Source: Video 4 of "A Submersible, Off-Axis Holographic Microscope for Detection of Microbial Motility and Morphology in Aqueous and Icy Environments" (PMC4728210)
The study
The authors build a field digital holographic microscope and use it to image unstained microorganisms in sea-ice brine, new ice, bottom ice and seawater near Nuuk, Greenland, testing whether shape and movement can serve as signs of life.

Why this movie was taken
It is part of the description of prokaryote-sized objects in natural samples. It shows seawater (the related figure says Malene Bay) in a thin sample chamber under 405 nm laser light. There is no dye or label; images are computed from holograms, and the caption says each is a projection through 10 z planes. Contrast is probably amplitude, but this is not stated for the movie. In this system prokaryotes have their greatest contrast in amplitude, brighter than background; chlorophyll absorbs 405 nm and looks dark. Objects can be passively carried by sample drift or Brownian motion. Single panel; grey scale. Temperature, any added nutrient, frame interval and scale are not given for this movie.

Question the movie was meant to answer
Do any objects in the seawater move by themselves, and if so, with what kind of path?

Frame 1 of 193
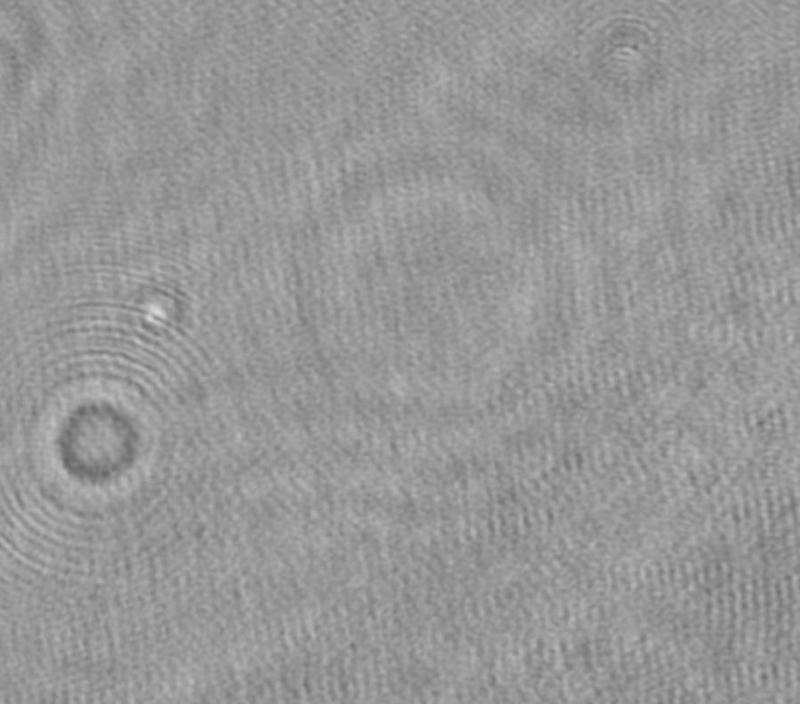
This seawater is a dilute suspension of unstained plankton, probably bacteria with some larger algal cells and dead debris. In other marine samples, many bacteria swim by turning flagella, rotary motors driven by an inward flow of ions (often sodium in marine species). At micrometre size, water's viscosity stops a cell almost as soon as its motor stops, so swimming needs continuous energy spending, and reversals or flicks of the flagellum reorient the path. Such runs and turns let cells search for patchy nutrients. A non-motile cell of the same size only jitters by Brownian motion and drifts with its neighbours. The movie asks whether any object moves independently of that shared drift.

The field is sparse at the start. One compact object brighter than background, as prokaryotes appear here, lies close to a broad dark ring with fringes around it. It is a candidate bacterium, though a mineral grain or detritus could scatter light similarly. The ring is probably the diffraction pattern of something out of focus, so its diameter is not a cell size and its darkness is not evidence of chlorophyll. A fainter, fringed spot lies far from both. One frame cannot show whether any of them is alive or swimming; their paths must decide.

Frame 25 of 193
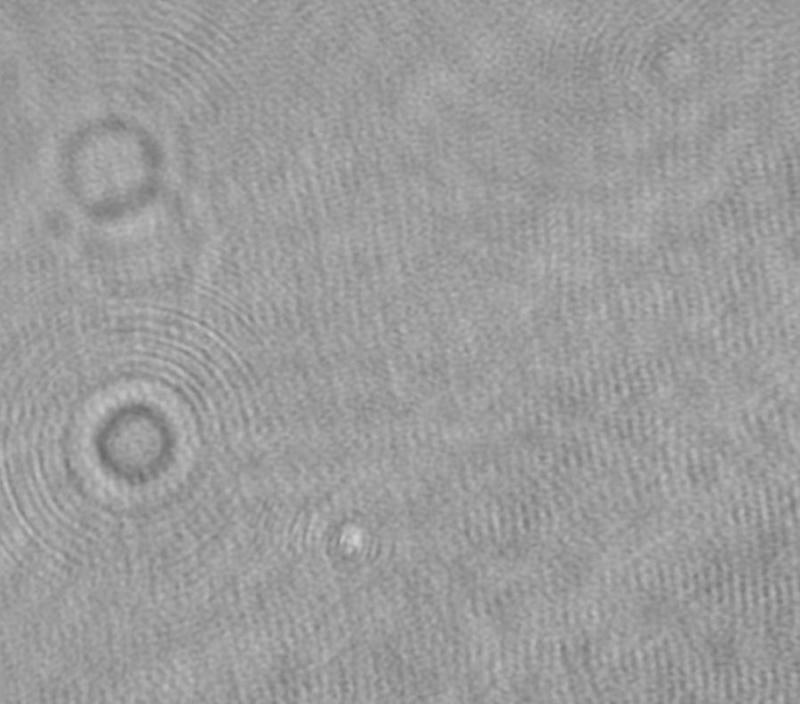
The compact object almost certainly swims: its motion is persistent and much faster than the slow shared drift, carried by the dark ring and the far fringed spot. It passes the ring on a nearly straight run for about 16 frames, then turns sharply by roughly 70 degrees between frames 16 and 21 and runs on at a similar pace (frame 20 is out of sequence and is left out). Brownian motion would not hold a course this long, and simple flow is unlikely to bend so abruptly while the neighbour drifts steadily.

The likeliest swimmer is a bacterium whose flagellar motor drove the run and whose reversal or flick reoriented it. The flagellum is unseen, so a small flagellated protist remains possible. One turn cannot show chemotaxis.

A second swimmer is probably present far from focus: a large, faint ring crosses the middle slightly faster than the compact object, nearly straight and across the drift, until it reaches the field's edge. Another ring enters along a smooth diagonal at about four times the first ring's pace; slow swimming or flow at another depth could explain it.

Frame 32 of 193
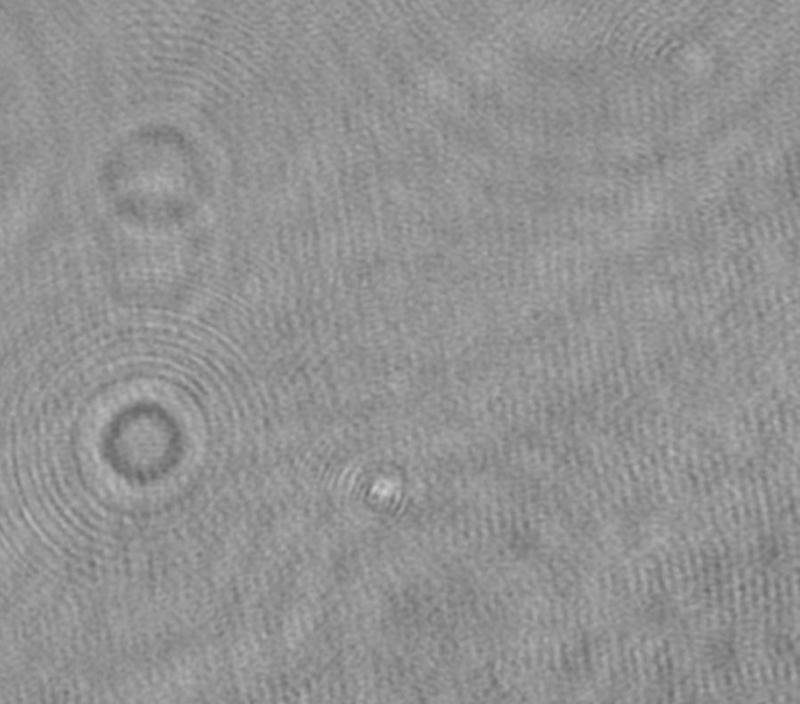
The swimmer reorients again, this time by nearly reversing. It moves away from the second ring's side of the field until about frame 27. By frame 29 it has turned back by roughly 160 degrees, and it then runs steadily on an oblique course at much the same pace as before the turn. The first ring and the far spot drift only slightly, so flow cannot account for this.

A flagellar motor switching its direction of rotation would do this: a polar flagellum that pushed the cell would now pull it, or the reverse. In marine *Vibrio alginolyticus*, near-180-degree reversals alternate with flicks averaging about 90 degrees [PMC4640873]. The earlier sharp turn followed by this one fits that pattern, but two turns cannot establish it.

The large, faint ring also turns back from the field's edge near frame 28, on a new oblique course. Steady flow would not do that, so it is probably a second swimmer. The second ring keeps an even pace about five times that of the first ring and does not stall, which leaves slow swimming or flow at another depth open.

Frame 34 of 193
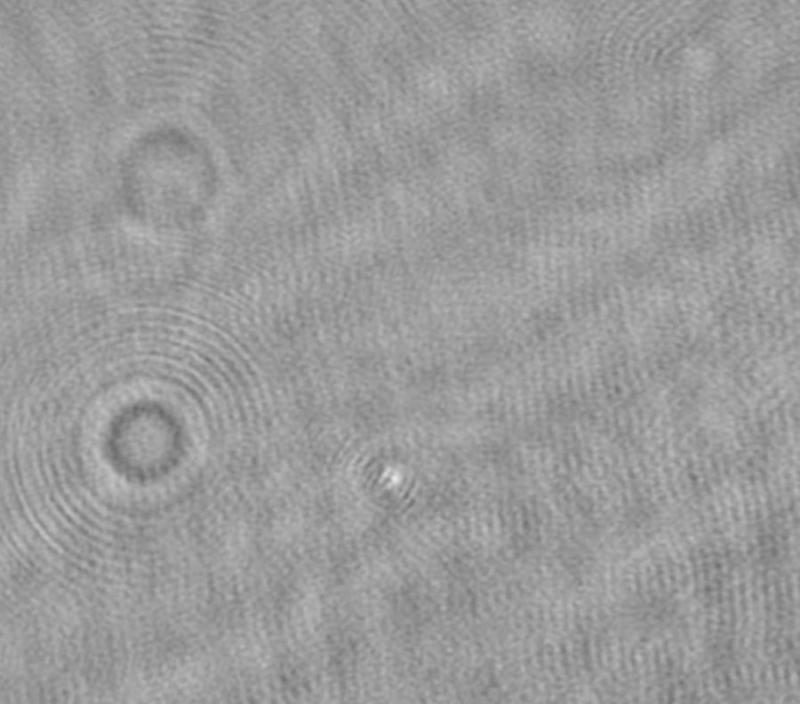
The swimmer is still on the run that followed its near-reversal, with no new turn: it moves farther up the same oblique path, covering several times the distance that the first ring drifts. The far spot also barely shifts, so local flow still does not explain this movement. Sustained travel after the reversal means thrust was restored in the new direction, probably by a flagellar motor that kept turning after it switched. Two frames are too few to measure the run's length or to tell a pushing from a pulling flagellum. The cell's core looks slightly more compact and brighter, perhaps because it moved nearer a reconstructed plane.

The second ring keeps moving sideways at little more than half the swimmer's pace and well ahead of the first ring. Its pace matches that of the preceding frames, as expected of a steady slow swimmer, though faster flow at a different depth remains possible. It is too far out of focus to say what kind of cell it might be.

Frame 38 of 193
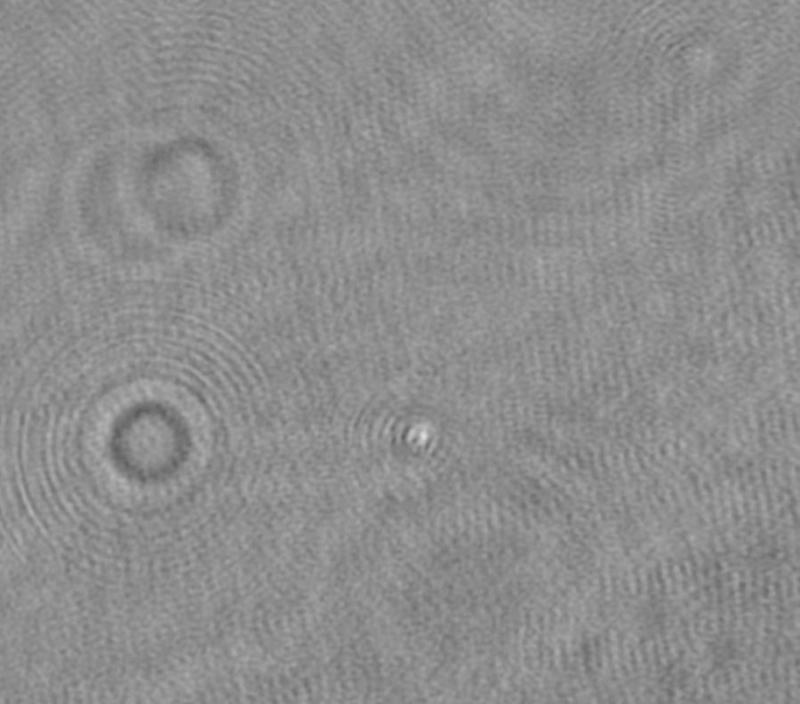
The swimmer keeps its heading and its pace. It travels nearly straight across the whole interval, advancing about as far per distinct image at the end as at the start (frame 37 repeats frame 36, so that apparent pause is not the cell's). Its flagellar motor, if it has one, is probably delivering steady thrust. The path contains no new sharp turn, so the reversal-and-flick pattern gains no support. The mark over the cell in frame 36 is a display artefact, not pigment fluorescence.

The second ring moves at a little under half the swimmer's pace, much as before. It still outpaces the almost stationary first ring, which leaves slow swimming or flow at another depth open. A fainter arc beside it moves the opposite way, against the drift; two neighbours travelling in opposite directions suggest that the arc is another out-of-focus swimmer, although flow at a different depth cannot be excluded yet.

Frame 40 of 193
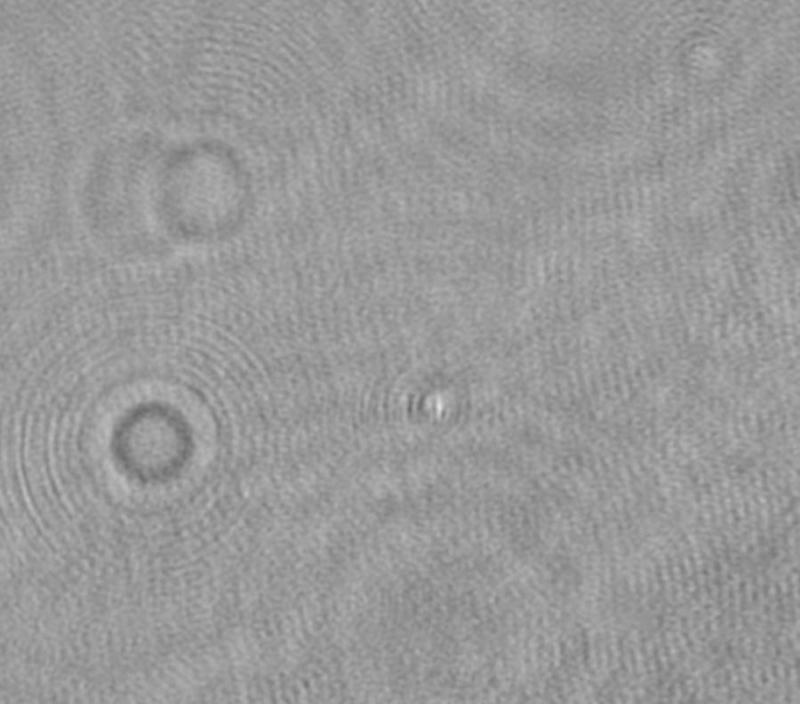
The swimmer keeps running without stopping or turning sharply. It advances in both steps on nearly the same oblique heading, somewhat farther in the second, although uneven frame timing could account for that. It goes roughly ten times as far as the first ring drifts, so a flagellar motor, or another propulsive organelle if this is a protist, is probably still delivering thrust. The one-sided fringes beside the cell are diffraction, not a visible flagellum.

The second ring moves at about half the swimmer's speed and pulls away from the faint arc, which barely shifts after travelling against the drift. The arc may be slowing before a turn, so it is a poor passive reference. The two rings' similar apparent curvature hints at comparable defocus, so their different paths modestly favour self-propulsion of at least one. Flow at another depth is still possible, because objects on opposite sides of focus can look alike.

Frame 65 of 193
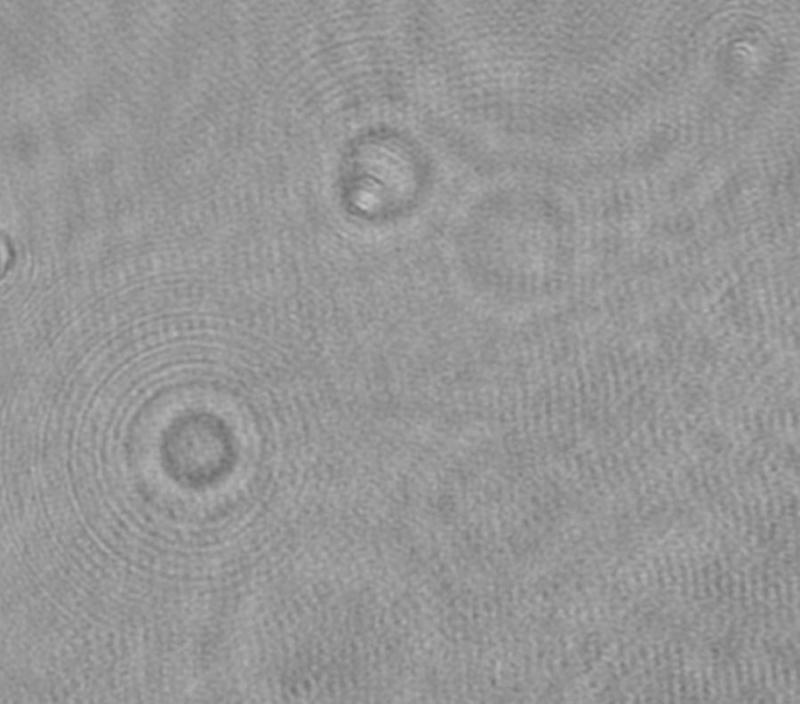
The swimmer makes a third reorientation, then travels against the shared drift. It keeps up its pace until about frame 47, then turns sharply by roughly 80–90 degrees around frame 49. The new run is nearly straight, slowest around frames 53–60 and faster by the end, while the first ring and far spot drift steadily the opposite way sideways. This strengthens the case for self-propulsion. A sharp turn, near-reversal and sharp turn fit a reverse-and-flick bacterium, probably with a polar flagellum, better than two turns did. Its overlap with the second ring is probably only projection: the ring keeps its course, so nothing indicates contact.

The large, faint ring runs back and forth along the drift axis, reversing near frames 44 and 54, so it is almost certainly a second swimmer, and its turns are near-reversals. The faint arc has turned to travel with the drift and overtakes the second ring, which keeps its slower, smooth course; the arc probably swims too.

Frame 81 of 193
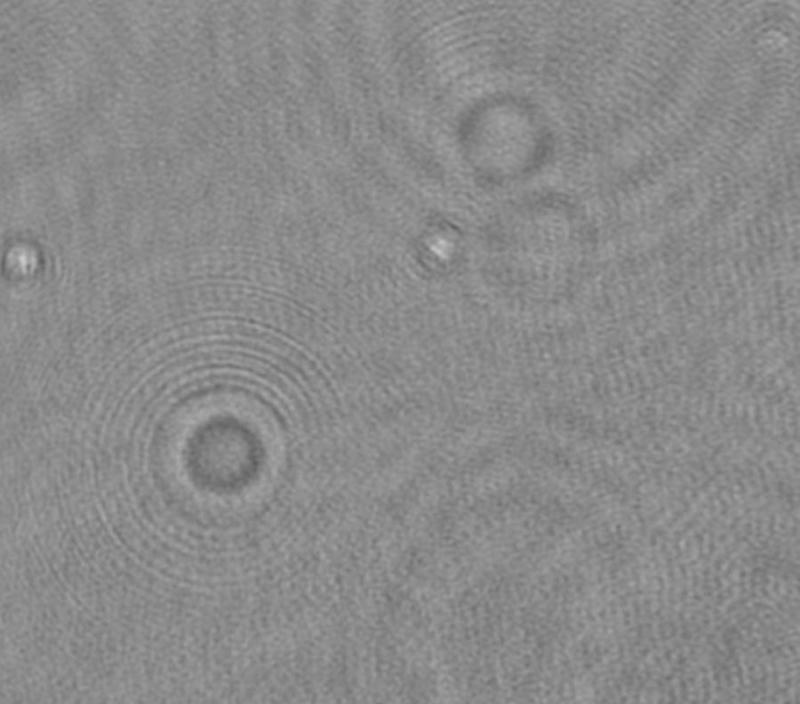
The swimmer reverses almost completely, its fourth reorientation. It runs obliquely against the drift to frame 70, then between frames 70 and 73 turns back by nearly 180 degrees, almost retracing its path. Its return is faster by the end, to which the drift adds only a little. The alternation of sharp turn and near-reversal now spans four events, strengthening the case for a polar flagellum whose motor reverses and flicks, though the flagellum remains unseen.

The faint arc, now a broad ring, is probably another swimmer: it moves away from the second ring until about frame 73, then comes back against the drift, which steady flow at another depth would not make it do. The large, faint ring reverses again near frame 68 and runs with the drift, staying on its back-and-forth line. The second ring keeps a steady, straight course, so flow at its depth remains possible.

A compact bright object entering at the edge drifts only as slowly as the first ring. It could be a non-motile cell or debris; brightness alone does not identify life.

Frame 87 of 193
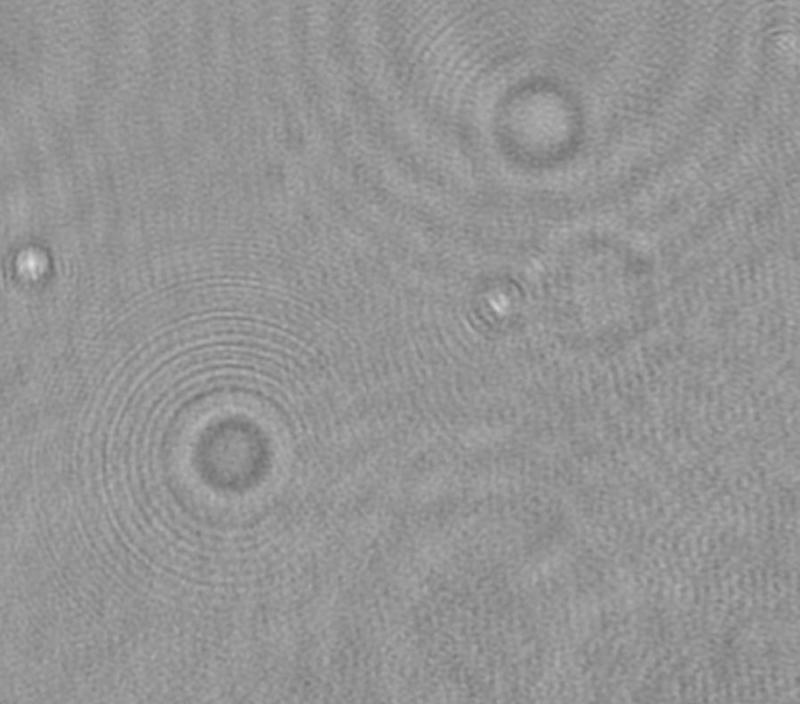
The swimmer runs on without a new turn, so the near-reversal led into a sustained run rather than a brief back-step. It keeps a nearly straight oblique heading and covers about nine times the distance the first ring drifts, so its propulsion, probably a polar flagellum, keeps delivering thrust. Its small advance at the start is matched by the second ring, which reflects uneven frame timing rather than a weaker motor.

The compact bright object and the first ring move almost equally, as expected for passive cells or debris, and the far spot is about as slow. They probably lie at different depths, so their agreement argues against strong flow differences between layers. The second ring, about four times faster and on another heading, is therefore more likely a slow swimmer.

The broad faint ring has turned once more and now travels with the drift, nearly parallel to the swimmer and at similar speed. A secondary optical image of the swimmer is unlikely, because the ring earlier moved with the drift while the swimmer moved against it. It is better read as a neighbouring swimming cell.

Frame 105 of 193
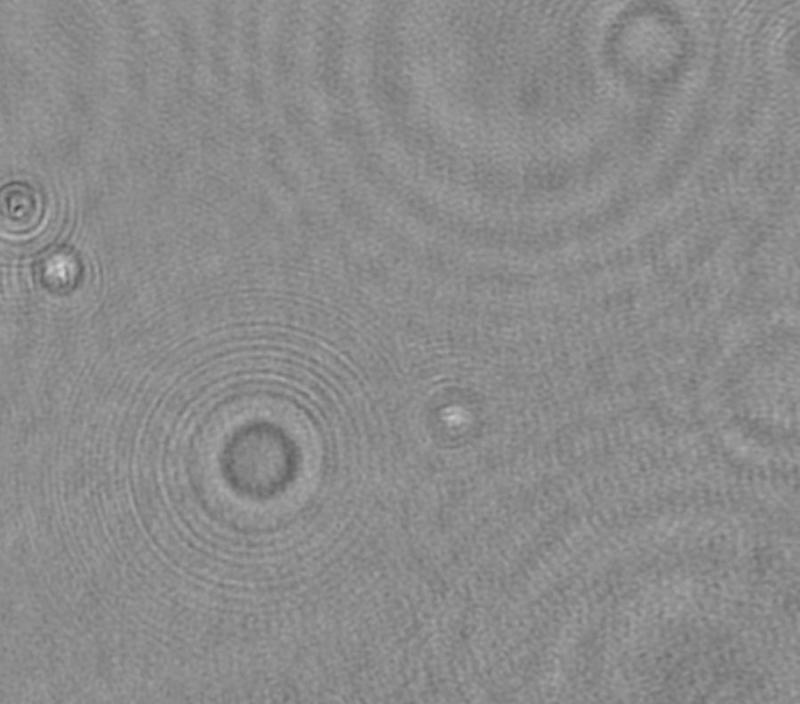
The swimmer makes a fifth reorientation, a sharp turn. It runs obliquely with the drift to frame 93, makes little headway by frame 96, then leaves about 100–110 degrees off its old course and partly against the drift. The first ring and compact bright object continue at their slow pace, so the turn belongs to the cell. Alternation between sharp turns and near-reversals now spans all five events. Known reverse-and-flick swimmers do this: a backward run ends when the motor returns to forward rotation, and the flagellum's flexible hook buckles, swinging the cell aside [PMC4640873]. That is probably happening here, though neither flagellum nor hook is visible. The slower last stretch may be tilt or reduced thrust.

The broad faint ring does not follow the turn but keeps going with the drift until it reaches the edge, as an independent swimming cell would. The large, faint ring reverses once more near frame 89 and then also runs with the drift. A fringed object with a dark centre enters slowly beside the compact bright one, probably carried passively; its darkness may be defocus rather than chlorophyll.

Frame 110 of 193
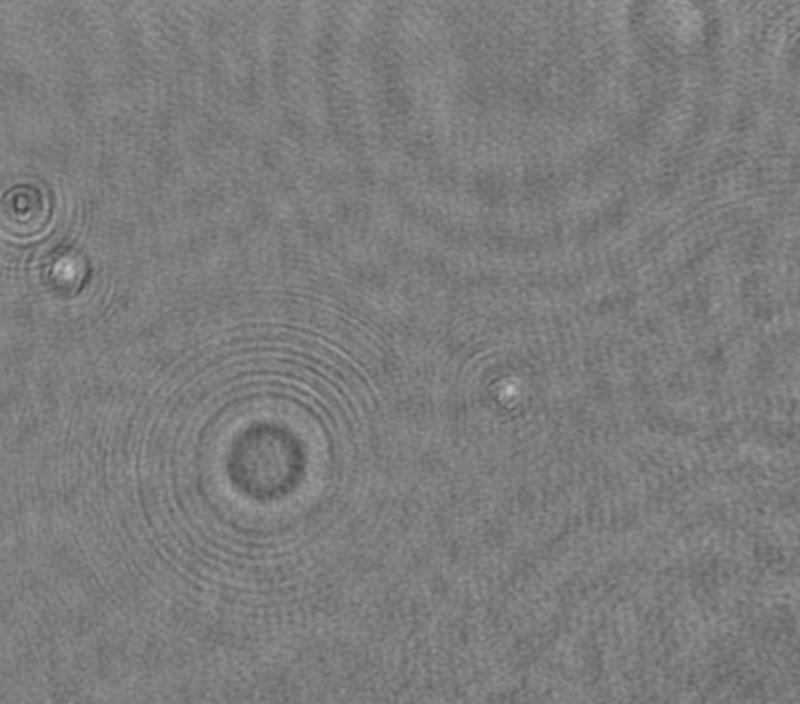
The swimmer makes a sixth reorientation, a near-complete reversal, then accelerates into a new run. It barely advances between frames 105 and 107, then covers several times more ground per frame through 110 on a nearly straight oblique course. Its heading, partly against the drift before, is now partly with it and roughly 170 degrees from the old one. The first ring and compact bright object keep creeping at their usual pace, so neither flow nor uneven frame timing explains the stall and recovery. After a sharp turn, a reverse-and-flick bacterium should next reverse, and this cell does, so the alternation now spans six events. The slow stretch I attributed to tilt or reduced thrust may instead have led into this turn.

The faster ring, probably the second ring, loses its dark rim and gains a brighter core while still outpacing the drift. It is probably changing depth, which could be slow swimming or vertical transport.

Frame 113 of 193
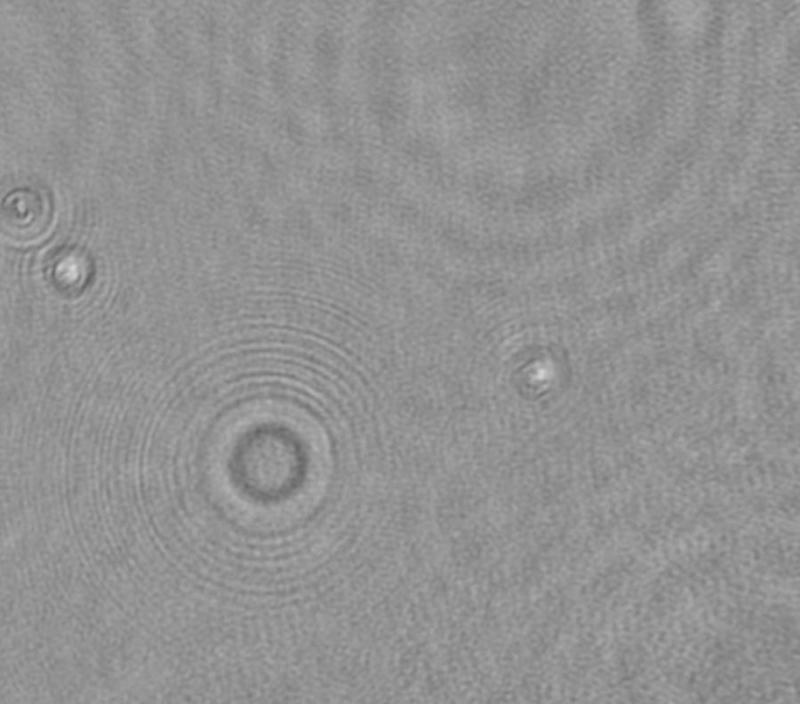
The swimmer is still on the run that began near frame 107, with no sharp turn or reversal. It keeps almost the same oblique heading and covers about ten times the distance of the first ring, so its motor, probably flagellar, is still pushing or pulling. Its pace holds through the interval (frame 112 repeats frame 111, so the apparent pause there is not the cell's). The core looks broader than at the start, but it stays as bright and its apparent size also varied among the preceding frames, so a change of depth is not established. The run adds nothing yet to the reverse-and-flick case.

The dark-centred object shifts slightly across the drift, toward its compact bright neighbour, and its core pattern changes. Rotation, settling or a change of depth could do this; the shift is too small to show swimming, but calling it simply carried along is now less secure.

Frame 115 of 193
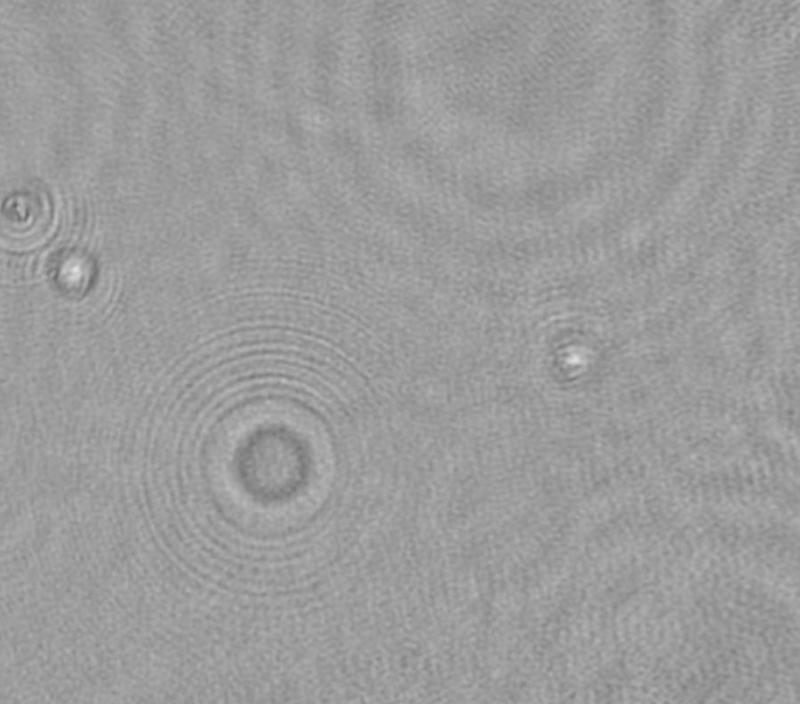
The swimmer continues the run that began near frame 107, without reversing or turning sharply. It advances on nearly the same oblique heading in both steps, the second perhaps slightly shorter, and covers eight or nine times the distance of the first ring. Sustained thrust, probably from a flagellar motor, explains this better than drift. Its core again changes a little in size and stays bright; an asymmetric cell rolling as it swims, or small shifts in depth, could do this. A longer run neither supports nor weakens the reverse-and-flick pattern, which needs the next turn.

The dark-centred object does not keep pace with its compact bright neighbour: its core stays put or edges slightly against the drift while its pattern changes again. Rotation, a depth change or weak motility could do this. The broad object with a bright core at the field's edge is no longer visible and has probably drifted or swum out.

